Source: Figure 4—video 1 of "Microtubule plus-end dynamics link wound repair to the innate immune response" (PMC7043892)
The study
The authors use a short pulse (1–3 s) of a 405 nm laser to make a small wound, about 2 µm across, in the lateral epidermis (a large syncytium called hyp7) of living young adult C. elegans immobilised with levamisole. They film what happens inside the cell afterwards, including the behaviour of the cytoskeleton.

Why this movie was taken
It follows two markers together in one wounded worm, with no RNAi treatment mentioned. Green is DNC-2::GFP, a knock-in tag on a dynactin subunit used as a reporter of growing (plus) microtubule tips. Red is Lifeact::mKate2, which binds filamentous actin and is expressed in the adult epidermis. Single merged panel. The printed clock is min:s and runs from 00:00 to 33:15; whether 00:00 is just before or just after the wound is not stated. According to the caption, an asterisk marks the wound site, but none is visible in the first and last frames. Scale bar 5 µm. The microscope and frame interval are not stated for this movie.

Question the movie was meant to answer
Do the distributions of DNC-2 and actin change after a laser wound, and if so when, where, and how do the two compare?

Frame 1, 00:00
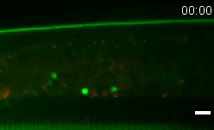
The hyp7 epidermis is a giant syncytium, with many nuclei sharing one cytoplasm beneath the cuticle, so a breach anywhere threatens a very large cell. In other work, its lateral ridge is several micrometres thick and filled with a microtubule meshwork, but the cell thins sharply over the muscles (PMC5053806), and small wounds are closed by an actin ring (PMC7855202). DNC-2 is part of dynactin, the partner of the minus-end-directed motor dynein; in C. elegans embryos it also rides on growing plus ends, which requires EBP-2 (PMC5552355). A local rise in DNC-2 would therefore suggest that plus tips are gathering there, although it could also reflect dynactin on cargo. Lifeact reports filamentous actin, so the pair can show whether the two cytoskeletal systems reorganise at the same place and time.

At this moment neither marker reveals a response: Lifeact is faint, in scattered puncta and short, irregular patches, and DNC-2 is mostly diffuse, with no ring or focus marking a wound. The few bright round DNC-2-channel bodies are already present, so they are not evidence of later recruitment; they may be autofluorescent organelles or vesicles. The continuous bright line along one border is probably cuticle at the body's edge, since signal falls almost to background beyond it, and the finely striped band opposite probably reflects the annular organisation of the body wall. In companion recordings from this study the epidermis is still intact at 00:00, so this is probably a pre-wound baseline.

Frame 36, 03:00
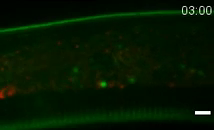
The epidermis has probably been wounded by now, since the site is marked from 00:15 to 02:00, but neither cytoskeletal system has yet built a clear repair structure there. The marked area, between the two brightest round bodies and slightly inward of them, lies about 4 µm from the centre of a patch 5–6 µm wide that is depleted of both markers and easiest to see from about 02:15. It could be cytoplasm disrupted by the laser; in a companion recording from this study, microtubules vanish from a similar-sized area within seconds of wounding. An organelle or nucleus coming into focus remains possible. Curved streaks carrying some DNC-2 and Lifeact signal run beside it, already distinct at 00:15–00:45 and fainter at 03:00. They might be early recruitment, but they are barely above the surrounding texture and similar wisps were present at the start.

The round bodies shift about 7 µm together with the tissue, so the worm is moving; they are not travelling to the wound. The brightest Lifeact is a mass far from the wound, part of it carried into view by that movement, so it is not a repair response. Any assembly is therefore slow or still below detection. In a companion recording the plus-tip protein EBP-2 gathers at wounds within about 1.5 min, before actin, so an early plus-tip response could be missed here.

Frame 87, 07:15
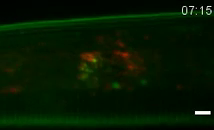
The epidermis has begun a local cytoskeletal response, with actin leading. Lifeact first brightens in one focus at 03:45–04:30, about 7 µm from the centre of the depleted area, then in patches on both sides of that area from 05:00–05:30, and in much brighter clusters by 07:15. DNC-2 rises only faintly from about 05:30 and becomes clear at 06:30, as puncta and short strands on one side, where much of it overlaps Lifeact; the opposite cluster is nearly all Lifeact. That asymmetry argues against simple channel bleed-through. One pre-existing round body lay in the DNC-2-rich cluster, so part of that signal is not new.

The two clusters are centred about 12 µm apart, and their inner edges are still about 5 µm apart, roughly the width of the depleted patch and wider than a 2 µm wound, so actin is assembling around a disturbed zone and has not formed a closing ring. Plus tips or dynactin cargo may be gathering alongside. The focal plane also drifts, as the distant Lifeact mass and the round bodies dim, so brightness and timing are approximate, but the stepwise build-up from 03:45 suggests real recruitment.

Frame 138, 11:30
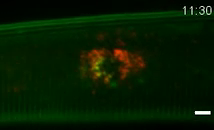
The epidermis is now organising its scattered cytoskeleton into a broken ring around the depleted centre. Lifeact patches strengthen and merge through 09:15–10:00 into two broad arms, and by 11:30 they enclose a core roughly 6–7 µm across, still open at gaps. The structure is elongated, about 20 µm along the body axis but only about 10 µm across it. Its outer extent changes little while the inner side fills in, which fits new actin assembly near the wound, perhaps with inward flow, better than whole-ring contraction.

DNC-2 changes position more than actin does. Its signal weakens in the outer part of one arm, and from about 10:00 weak DNC-2 lies along that arm's inner margin. It brightens into a partial arc abruptly, between 11:15 and 11:30. DNC-2 therefore lies partly inside the actin and partly over it, as if plus tips were advancing toward the wound edge, although dynactin on cargo remains possible. The opposite arm is still almost all Lifeact. The surface striations sharpen in that same 15 s step while the round bodies dim, so the arc's position is more trustworthy than its sudden appearance, which a focal shift may have unmasked.

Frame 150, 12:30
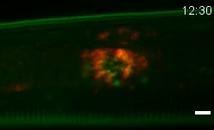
The epidermis now shows DNC-2 on both sides of the wound, inside a more continuous actin ring. Little changes until 12:00. By 12:15 DNC-2 overlaps Lifeact along the inner margin of the arm that had looked almost all Lifeact, and fine DNC-2 wisps reach into the core. At 12:30 Lifeact also bridges much of the gap between the arms on the side facing the bright border line.

The actin-bounded opening is still roughly 6 µm across and the faint outer extent about 20 µm along the body axis, so the ring is filling in rather than measurably contracting. Plus tips may be extending past the actin toward the wound, but dynactin on cargo remains possible.

The abruptness calls for caution: at 12:15 the background drops while distant Lifeact patches and the round bodies sharpen together, as expected from refocusing. The newly visible DNC-2 may therefore have built up earlier out of focus, and the one-sidedness I noted before may have been partly a focal effect. The inner position of DNC-2 relative to actin is the firmer finding.

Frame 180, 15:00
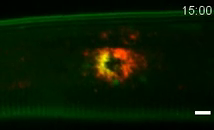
The epidermis is compacting its actin ring, while DNC-2 switches from one flank to the other along its inner edge. Lifeact gradually fills remaining gaps and the ring's inner border smooths. The actin-bounded opening narrows to about 5 µm, and peripheral Lifeact thins at the two ends, so the outer extent along the body axis falls from about 21 to 16 µm while it stays about 11 µm across. This is the first hint of inward movement, through contraction or through assembly inside and loss outside.

DNC-2 changes faster. At 13:30 it is almost twice as strong on the flank that it had reached only by 12:15; by 14:15 the two flanks are even, and by 15:00 it forms a thick, bright crescent overlapping actin on the flank where its first arc lay, over three times stronger than the opposite side, and fades from the core. Lifeact stays nearly equal on both flanks throughout. Plus tips may be accumulating locally on actin, or dynein–dynactin may be delivering cargo.

The surface striations do not change appreciably until about 15:00, after the switch is under way, and Lifeact's balance holds, so uniform defocus is an inadequate explanation. DNC-2's inner position is now less distinct, since the crescent extends well into the actin.

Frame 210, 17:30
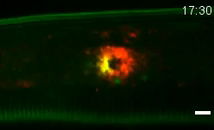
The epidermis is closing its actin ring around the wound, now from both margins. Lifeact fills the notch beside its brightest patch by about 16:15 and the remaining gap across the core by 17:00, leaving a nearly continuous annulus around a rounder opening of about 4 µm. Peripheral Lifeact thins too, so the faint outer extent along the body axis falls from roughly 16 to 14 µm, while across the axis it stays about 11–12 µm: the elongated structure becomes rounder instead of shrinking evenly. Inward movement would do this, though assembly inside with disassembly at the two ends would look the same. Earlier work in this epidermis favours Arp2/3-driven polymerisation, with non-muscle myosin restraining closure (PMC7855202).

DNC-2 follows the inner margin as a C-shaped arc at 15:45, then retreats from one end, where Lifeact remains, and by 17:30 is a compact focus on the same flank. Plus tips or dynactin cargo may be concentrating there as the arc shortens. Its dip at 17:00 and rebound at 17:30 accompany background and round-body changes, so probably reflect refocusing. The one-sidedness survives that refocus unchanged, while Lifeact is equal on both flanks, so it is firm for this interval.

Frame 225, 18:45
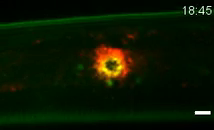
The epidermis now shows DNC-2 as a nearly complete ring nested inside the actin ring. From 17:45 DNC-2 spreads from its one-flank focus along the inner margin into a C-shaped arc, holding steady until 18:15. By 18:45 it surrounds the opening, thinnest on the side facing the bright border line, with a broad Lifeact-rich, DNC-2-poor zone outside it. Plus tips may be gathering at the leading margin while actin forms the wider collar behind, though dynactin on cargo could give the same pattern.

The opening remains about 3.5–4 µm across, so this step reorganises the margin with little closure.

DNC-2 filling the core at 18:30 is transient and coincides with general blurring, so it is probably out-of-focus signal rather than entry into the wound. The ring's sudden completion straddles that blurred frame and may be partly unmasking. Even so, DNC-2 rises clearly on the flank that had lacked it while Lifeact there hardly changes, so a real spread of plus tips or dynactin is the simpler reading.

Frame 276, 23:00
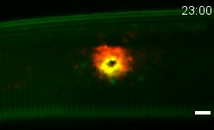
The epidermis resumes closing the wound: the actin-bounded opening narrows from about 3.5–4 µm to 2–2.5 µm, mostly by 21:30, while the bright collar stays near 12 µm along the body axis and about 10 µm across. The collar is therefore thickening inward, as expected if actin polymerises at its inner margin; contraction of the whole ring would have drawn in the outer edge.

DNC-2 is far less settled. From 19:30 it leaves its ring for a broad patch spanning the actin of the flank opposite its earlier focus, becomes over three times stronger there by 20:45, returns to surround the opening by 21:30–22:15, and by 23:00 is thickest on the side away from the bright border line, still well inside most of the actin. Lifeact stays almost equal on both flanks throughout. This may reflect rapid turnover of plus tips or dynactin cargo on a steadier actin scaffold. The cuticular striations sharpen slowly and go on sharpening while DNC-2 returns to its ring, so focal drift alone does not explain the excursion, though tilt could add to it. The opening is dark in both markers at the same place, which argues against a sideways offset between channels. What recurs is DNC-2 at the inner margin; which side it favours does not persist.

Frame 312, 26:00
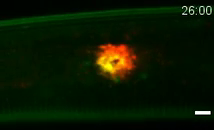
The epidermis is still closing the wound, but slowly. The actin-bounded opening shrinks from about 2–2.5 µm to an irregular gap of about 1.5–2 µm, and by 26:00 weak Lifeact signal tints it. The collar's outer extent stays near 12 µm along the body axis, consistent with continued polymerisation at the inner margin, though the slit-like gap at 25:30 accompanies blurring and the core may be partly masked.

DNC-2 keeps enclosing the opening, but its brightest part moves. It holds an inner ring until 24:00, extends over one flank at 24:30, is brighter on the opposite flank at 25:00, is nearly even by 25:30 and favours the first flank again at 26:00. Lifeact keeps nearly the same outline and the same balance between flanks. Growing plus ends, or dynactin cargo, can turn over within such intervals. A refocus at 23:30 and single blurred frames show that the worm still moves, so brief tilt may exaggerate the reversals, but striations and background hardly change from 24:00 to 26:00. The opening lies at the same place in both markers at 26:00, so a sideways channel offset does not explain the asymmetry. DNC-2's concentration near the wound remains the reliable finding.

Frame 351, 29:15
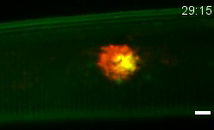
The epidermis has nearly sealed the actin opening, but slowly. The irregular gap becomes a shallow, curved slit about 2 µm long and under 1 µm wide, tinted by Lifeact, while the collar stays 12–13 µm along the body axis. This still fits actin polymerising at the inner margin more readily than contraction of the whole ring, although a blurred core could overstate closure.

DNC-2 spreads from its one-sided patch at 26:30 into a compact ring hugging the opening at 27:00–27:30, then shifts to the opposite flank from 28:00. By 29:15 it covers actin there almost to the collar's outer edge. Its brightest region has moved 4–5 µm since 26:00, whereas the small DNC-2-channel bodies around the collar and the collar itself have moved only about 1 µm, with the tissue. A sideways channel offset therefore looks unlikely.

Plus tips or dynactin cargo may be redistributing. The cuticular striations sharpen slightly as Lifeact dims by about a tenth on the flank losing DNC-2, so tilt or refocusing probably contributes, but DNC-2 there falls by more than half.

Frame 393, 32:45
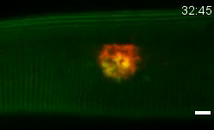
The epidermis makes little further progress in closing the wound: the slit closes from one end, leaving by 31:00 a rounder pit about 1 µm across at the other, which persists and is Lifeact-tinted by 32:45. The collar stays about 13 µm along the body axis, so closure has slowed to a near plateau, perhaps as inner-margin polymerisation nears completion. A residual gap in actin need not mean an open plasma membrane, which neither marker reports.

DNC-2 encloses the slit at 29:45–30:15, then shrinks into a smaller, uneven ring around the pit by 31:00, with a weaker extension into the actin away from the bright border line. At 32:45 that bright ring fades suddenly and dimmer DNC-2 patches reach the collar's outer part on the opposite flank.

Plus tips or dynactin cargo may be dispersing as repair slows: on the flank that was brightest at 29:15, DNC-2 falls by about two thirds, against about 15% for Lifeact. However, Lifeact also turns mottled while background and cuticular striations rise steadily, so the focal plane has probably moved toward the cuticle; disassembly is not established. Across the recording, DNC-2 repeatedly returns to the wound margin inside a broader, steadier actin collar.

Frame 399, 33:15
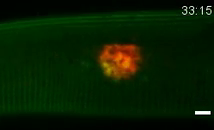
The epidermis ends the recording with its actin collar in place, while DNC-2 signal weakens at the wound margin. In two steps, at 33:00 and 33:15, the bright DNC-2 beside the pit fades, until that region is mostly Lifeact with only a faint, broken DNC-2 outline around the pit. The strongest DNC-2 left is a patch near the collar's outer edge, away from the bright border line. On the flank losing DNC-2 the signal halves in 30 s while Lifeact there falls by only a few per cent. Lifeact keeps its outline, about 13 µm along the body axis, and stays bright around the core, so actin has not come apart. The pit is shallower and more Lifeact-tinted, perhaps from the last inner-margin polymerisation, but 30 s is too short to call it closed.

Plus tips or dynactin cargo may be leaving as repair slows. Yet the surface striations are now at their sharpest, and one faint DNC-2-channel body beside the collar appears as another dims, so tilt or refocusing probably contributes, especially if DNC-2 and actin lie at different depths.

Overall, both markers concentrate at the wound after a delay of minutes, actin visibly first as a persistent collar, DNC-2 later and more changeably, often at its inner margin.

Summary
The wounded hyp7 syncytium builds a local actin collar, and DNC-2 visibly joins it later. At 00:00 neither marker shows a wound structure; the site is marked from 00:15. Lifeact gathers from about 03:45, and DNC-2 is clear by 06:30. By 11:30 actin forms a broken ring around a 6–7 µm core, with DNC-2 along one inner margin. By 17:30 the ring is nearly continuous and its opening is about 4 µm. Its faint outer extent along the body axis has fallen from about 21 to 14 µm, while across the axis it stays near 11–12 µm, so an elongated structure becomes round. The opening then narrows to 1.5–2 µm at 26:00 and becomes a shallow, tinted pit by 33:15, while the bright collar holds at about 12 by 10 µm. Later closure therefore looks more like filling from the inner margin, probably by polymerisation, than whole-ring contraction. DNC-2 forms arcs, rings and one-sided patches, then weakens at the margin. Refocusing (clearest at 12:15, 17:30 and 23:30) and late drift toward the cuticle affect its brightness. Neither marker reports membrane sealing.

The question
Partly answered. Both distributions change and concentrate around the wound (00:00 versus 11:30), actin visibly first. DNC-2 overlaps actin but often lies nearer the opening: along one flank at 11:30 and 17:30, nearly all round at 18:45, and around much of the core at 26:00. At 33:15 its strongest patch is near the collar's outer edge, while actin persists. Concentration of both markers at the wound is clear. Exact onset is not, because the pulse time is unstated and focus drifts. In a companion recording from the same study the plus-tip protein EBP-2 gathers at wounds within about 1.5 min, before Lifeact, so DNC-2's lag here may reflect detection or a difference between dynactin and EBP-2. This is one worm without an unwounded control, and DNC-2 alone cannot separate growing plus tips from dynactin on cargo, nor show that either system depends on the other.

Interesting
1. The actin structure seems to change in two phases: it shortens along the body axis until about 17:30, then its outline holds while the opening fills. Inward flow or disassembly at its two ends may precede inner-margin polymerisation. Moderate confidence. Photoconverting actin in the collar would separate flow from assembly; Arp2/3 and myosin depletion would test the drivers.

2. DNC-2 repeatedly switches flanks (for example between 13:30 and 15:00, and between 17:30 and 21:00), differing three- to fourfold between them, while Lifeact on the same flanks differs by no more than about a fifth. Microtubule growth may be locally uneven, or dynactin may bring cargo. Moderate confidence that the asymmetry is not just defocus, since it survives one refocus; low confidence in its cause. Fast z-stacks with EBP-2, tubulin and dynein markers, with and without dynein depletion, would help.

3. The collar's border facing the bright line is unusually straight at 17:30, 26:00 and 33:15, and it follows an edge of Lifeact-positive epidermis already present at 00:15. That edge is probably where the thick lateral ridge of hyp7 gives way to the very thin layer over muscle known from other work (PMC5053806), limiting where actin can assemble. Moderate confidence for a pre-existing boundary, lower for its identity; a seam junction is possible. Junction and muscle markers, with wounds at varied distances, would test this.

